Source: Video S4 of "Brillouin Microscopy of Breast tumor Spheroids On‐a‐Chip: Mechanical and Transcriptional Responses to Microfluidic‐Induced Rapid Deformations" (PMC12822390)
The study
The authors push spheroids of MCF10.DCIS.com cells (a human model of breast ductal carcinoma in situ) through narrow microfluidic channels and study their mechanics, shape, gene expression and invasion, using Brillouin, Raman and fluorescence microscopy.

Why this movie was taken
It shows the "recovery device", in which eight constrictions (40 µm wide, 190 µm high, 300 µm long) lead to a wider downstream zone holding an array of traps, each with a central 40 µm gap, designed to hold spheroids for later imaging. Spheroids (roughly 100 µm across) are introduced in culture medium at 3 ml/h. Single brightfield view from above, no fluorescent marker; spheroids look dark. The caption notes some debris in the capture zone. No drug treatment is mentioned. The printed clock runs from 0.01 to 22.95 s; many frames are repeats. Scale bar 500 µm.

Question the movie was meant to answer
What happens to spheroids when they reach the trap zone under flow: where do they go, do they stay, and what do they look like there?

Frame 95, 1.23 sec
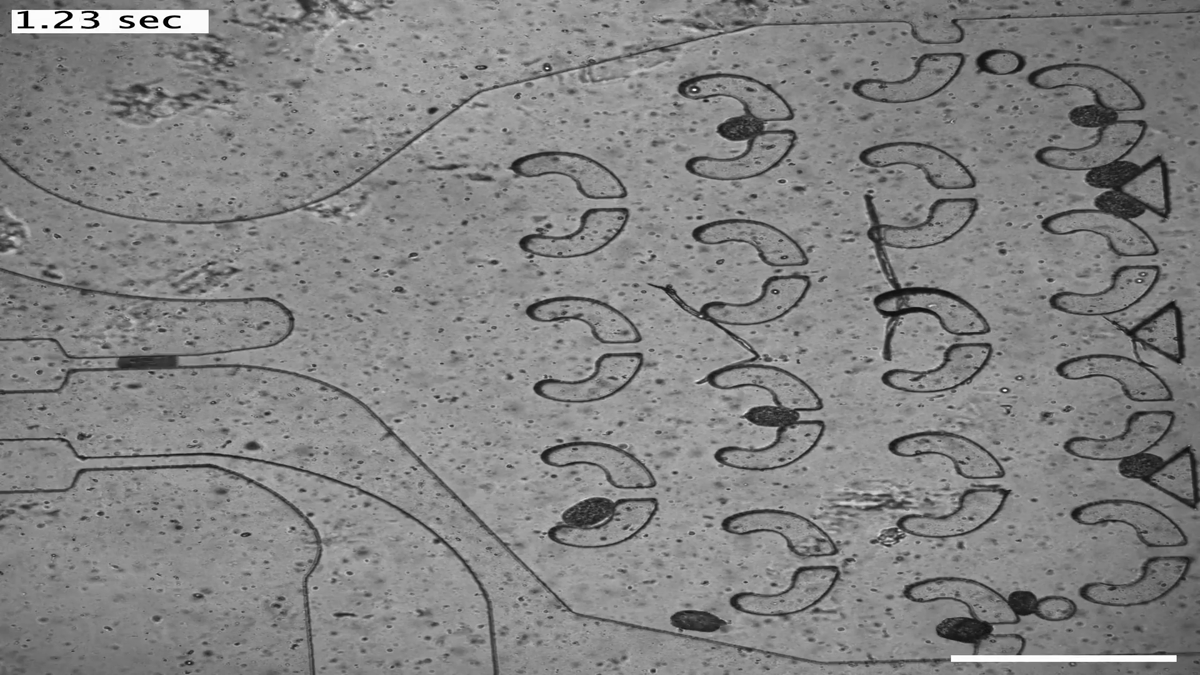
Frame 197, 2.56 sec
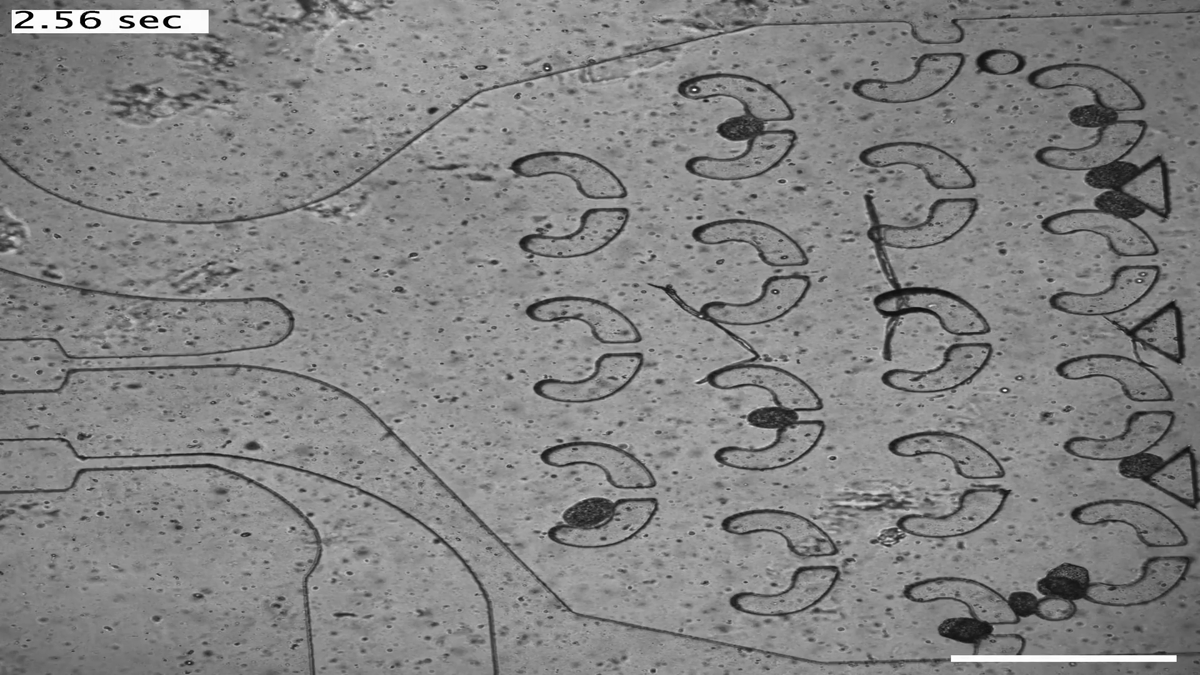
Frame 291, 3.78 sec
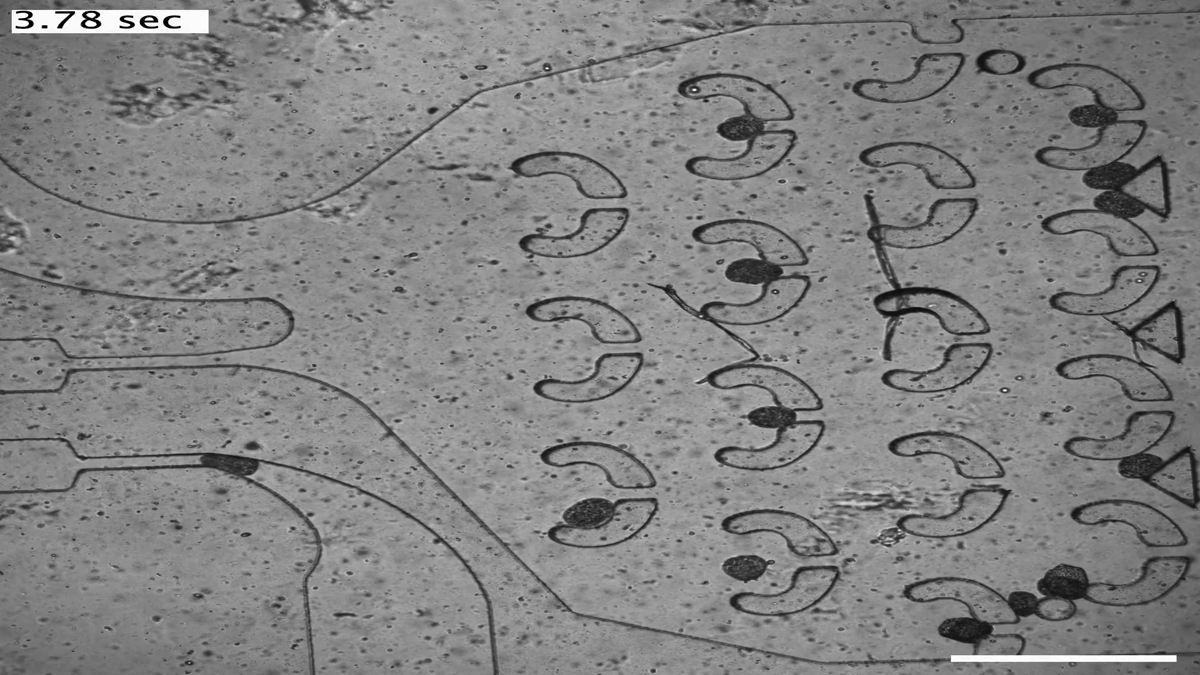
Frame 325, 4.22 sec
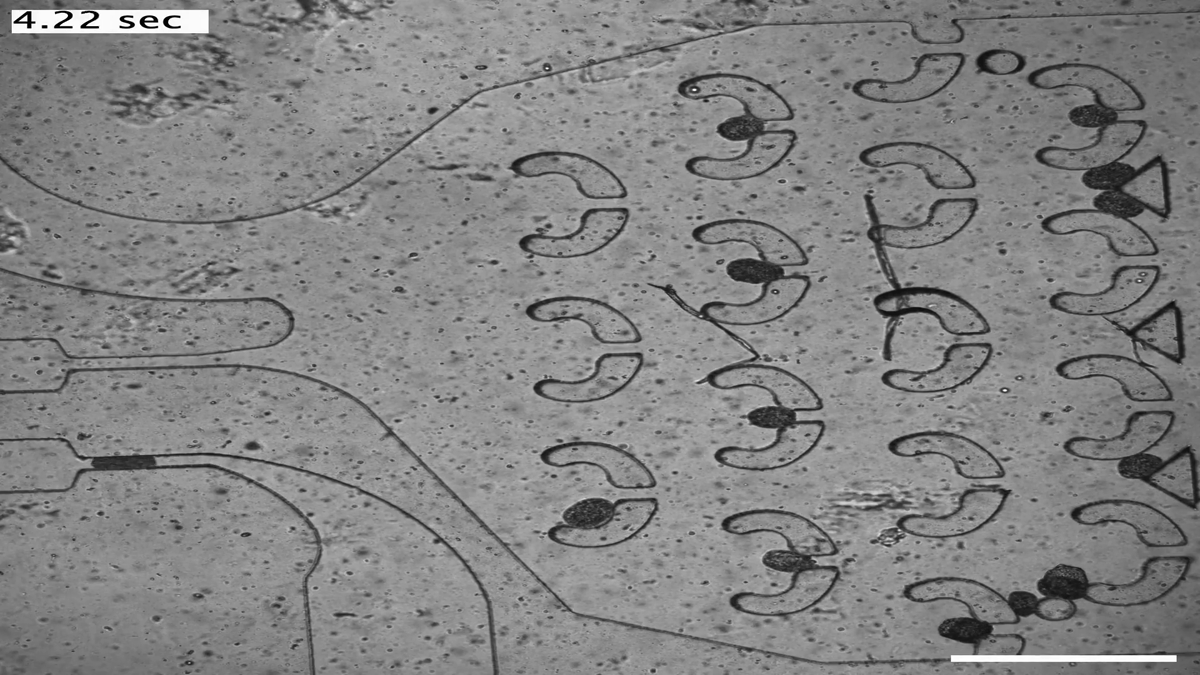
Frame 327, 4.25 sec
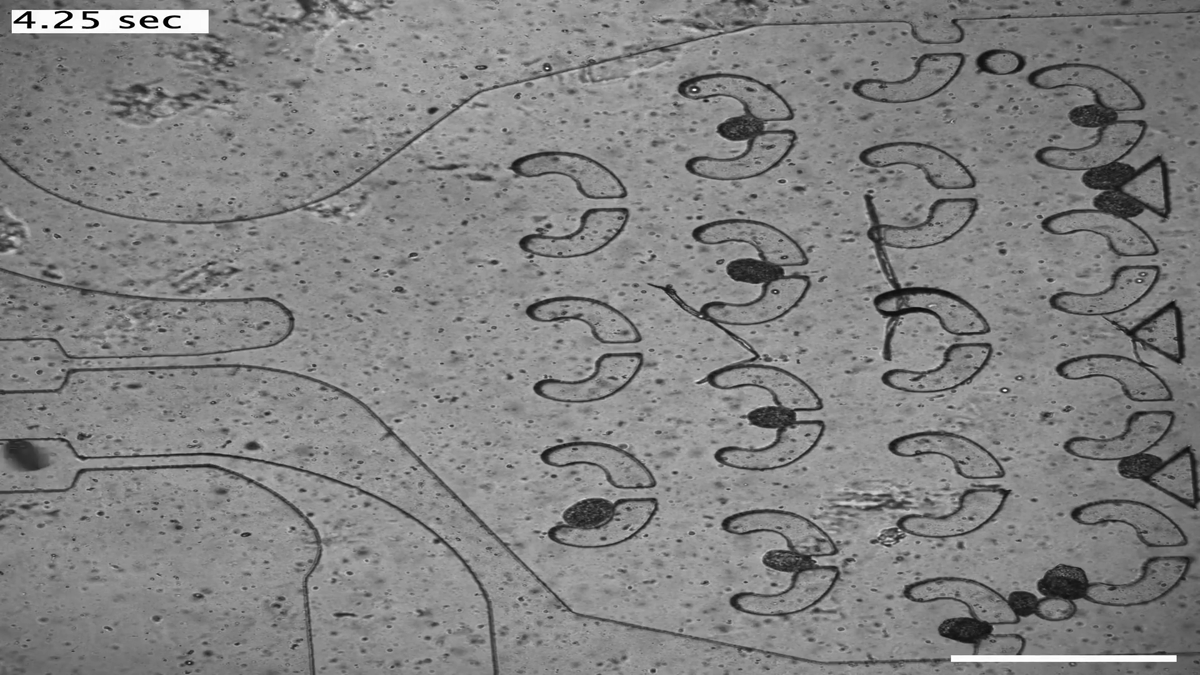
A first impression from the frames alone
Several captives look rounder after the unseen 13 s than just after capture. Seen in frames: the off-gap spheroid is long and oblique at 0.27-4.25 s but rounder by 18.21 s. The second-column captives, slim or elongated at 0.84-4.25 s, look broader across the flow or shorter by about 18 s, although three remain at gaps. Established: tissue spheroids recover in a fast elastic step followed by slower viscous relaxation, while steady suction alone should draw tissue further in. Inference: a second recovery over seconds may follow the 0.03 s recoil, driven by cortical tension and junction remodelling even in a trap. A temporary fall in flow, rotation or a focus change could look similar, and a change shared by several captives makes a flow drop a serious rival.

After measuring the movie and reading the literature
Squeezed tumour spheroids round up within seconds
Four of four freshly trapped breast tumour spheroids are rounder after a 13-second cut in the movie, two of them already rounding on screen beforehand, and the source paper already reports and plots this recovery.

Some tests could not be run: the 13 s between 4.28 and 17.51 s are missing, there is no pump record, and no drug condition exists for the traps. Surface texture could not be matched across the cut, so reseating there is not excluded.

Four of four captives are rounder after the cut at three thresholds, after correcting the vertical squeeze of the display (about 1.78, from trap proportions). But the timing needs correcting. The two captives watched for more than three seconds were already rounding on screen. The off-gap spheroid falls from aspect ratio 1.58 at 0.79 s to 1.35 at 4.28 s, and a gap captive from 1.44 to 1.22; both are near 1.16 after the cut. The other two were caught within a second of the cut, lengthen to 1.29 and 1.36 as they are drawn in, and are 1.20 and 1.18 afterwards. Only the last one clearly withdraws from its gap (6 px).

The off-gap spheroid is the cleanest case. Its surface pattern is followed with correlation 0.86 to 0.98 through the first seconds, so it changes shape rather than rolling. One decay of about 1.7 s fits, with a plateau near 1.33, and a slower phase is inferred from its later value.

A flow drop is unlikely to be the main cause. The entrance is plugged just before and just after the cut. When the plug clears, mean aspect ratios move by only -0.008 to +0.022, and three captives seated before the movie began barely change across the cut (correlation 0.97 to 0.99). Against my reading: three other older captives, at pillars, did reseat; one gap captive briefly re-lengthened at 3.3-3.6 s, and nearly half of its small change returned when flow resumed.

One spheroid in the one relevant other movie repeats the course, from 1.40 to 1.26 by 12.6 s and about 1.13 by 143 s.

The source paper states this: spheroids enter the traps elongated and round up within 10 to 20 s. Fig S11b plots it in 21 and 14 spheroids, with rotating spheroids excluded. Outside the paper, the nearest opened study is PMC10045894, where spheroid tongues retract within tens of seconds after aspiration.

What is left is faster sampling in one captive. Cortical tension or junction remodelling is untested; passive viscosity or fluid exchange would look alike. This is an ordinary, already reported recovery.

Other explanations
1. Fall in flow or pressure (main cause across the cut about 8%). For: several captives change together; D's tip retreats 6 px; B's brief reversal at 3.3-3.6 s suggests some sensitivity to flow. Against: the constriction entrance is plugged both just before (about 3.6-4.2 s) and just after the cut (17.5-18.0 s), yet shapes differ. When the plug clears, mean AR changes only by +0.011, +0.022, +0.006 and -0.008 in A to D, far less than needed to return to pre-cut values in A, C and D; in B it is nearly half of the small 0.049 change. Three older captives hardly change across the cut. A transient inside the unseen 13 s is not excluded.

2. Rotation or reseating (main cause across the cut about 15%, contributor perhaps 40%). For: 3 of 6 older captives checked, the ones lodged at triangular pillars, visibly moved across the cut (correlation 0.45 to 0.68); A's texture cannot be matched across it. Against: A's on-screen rounding has preserved texture.

3. Focus or display change (about 2%). An empty trap wall correlates 1.000 across the cut, there is no drift, and the result holds at three thresholds.

4. Splice. It makes the change look like a step but cannot produce the on-screen rounding in A and B.

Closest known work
PMC12822390 (source, opened): same spheroids and traps, same recovery over 10-20 s and longer, in 35 spheroids with rotating ones excluded. It differs in that flow was stopped and sampling was every 4.2 s. Left as new: only sub-4 s kinetics in one clean captive before the recording's flow was deliberately stopped.

PMC10045894 (opened in part): on-chip aspiration of HEK293T, NIH3T3 and MCF10A spheroids; elastic then viscous response under suction, and tongues that retract, mainly elastically, within tens of seconds when pressure is removed. Differs in imposed pressure steps and no prior rapid constriction.

PMC11061759 (opened in part): spheroid viscoelasticity under constant-load compression; loading, not recovery in a trap.

Other results were seen only as search openings.

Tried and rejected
- I first read leftward motion in the lower channel at 4.2 s as flow reversal. Rejected: Figs 4a and S10 show that row normally runs leftward before the U-turn; the movie is mirror-imaged.
- Correction factors 1.33 and 1.6 were replaced by 1.778 after comparison with Fig 4c; they overstated elongation along the flow.
- The first plug measure looked at the wrong rows and returned zeros; corrected in a check, where it detects visible transits.
- First crop boxes missed three captives; corrected in a check.
- A single exponential for B gave 2.9 to 9 s depending on threshold and is not used.
- Texture matching across the cut is uninformative: its null is as high as the signal.
- My earlier statement that aspect ratios moved by at most 0.05 after the plug cleared is replaced by the means in a check.

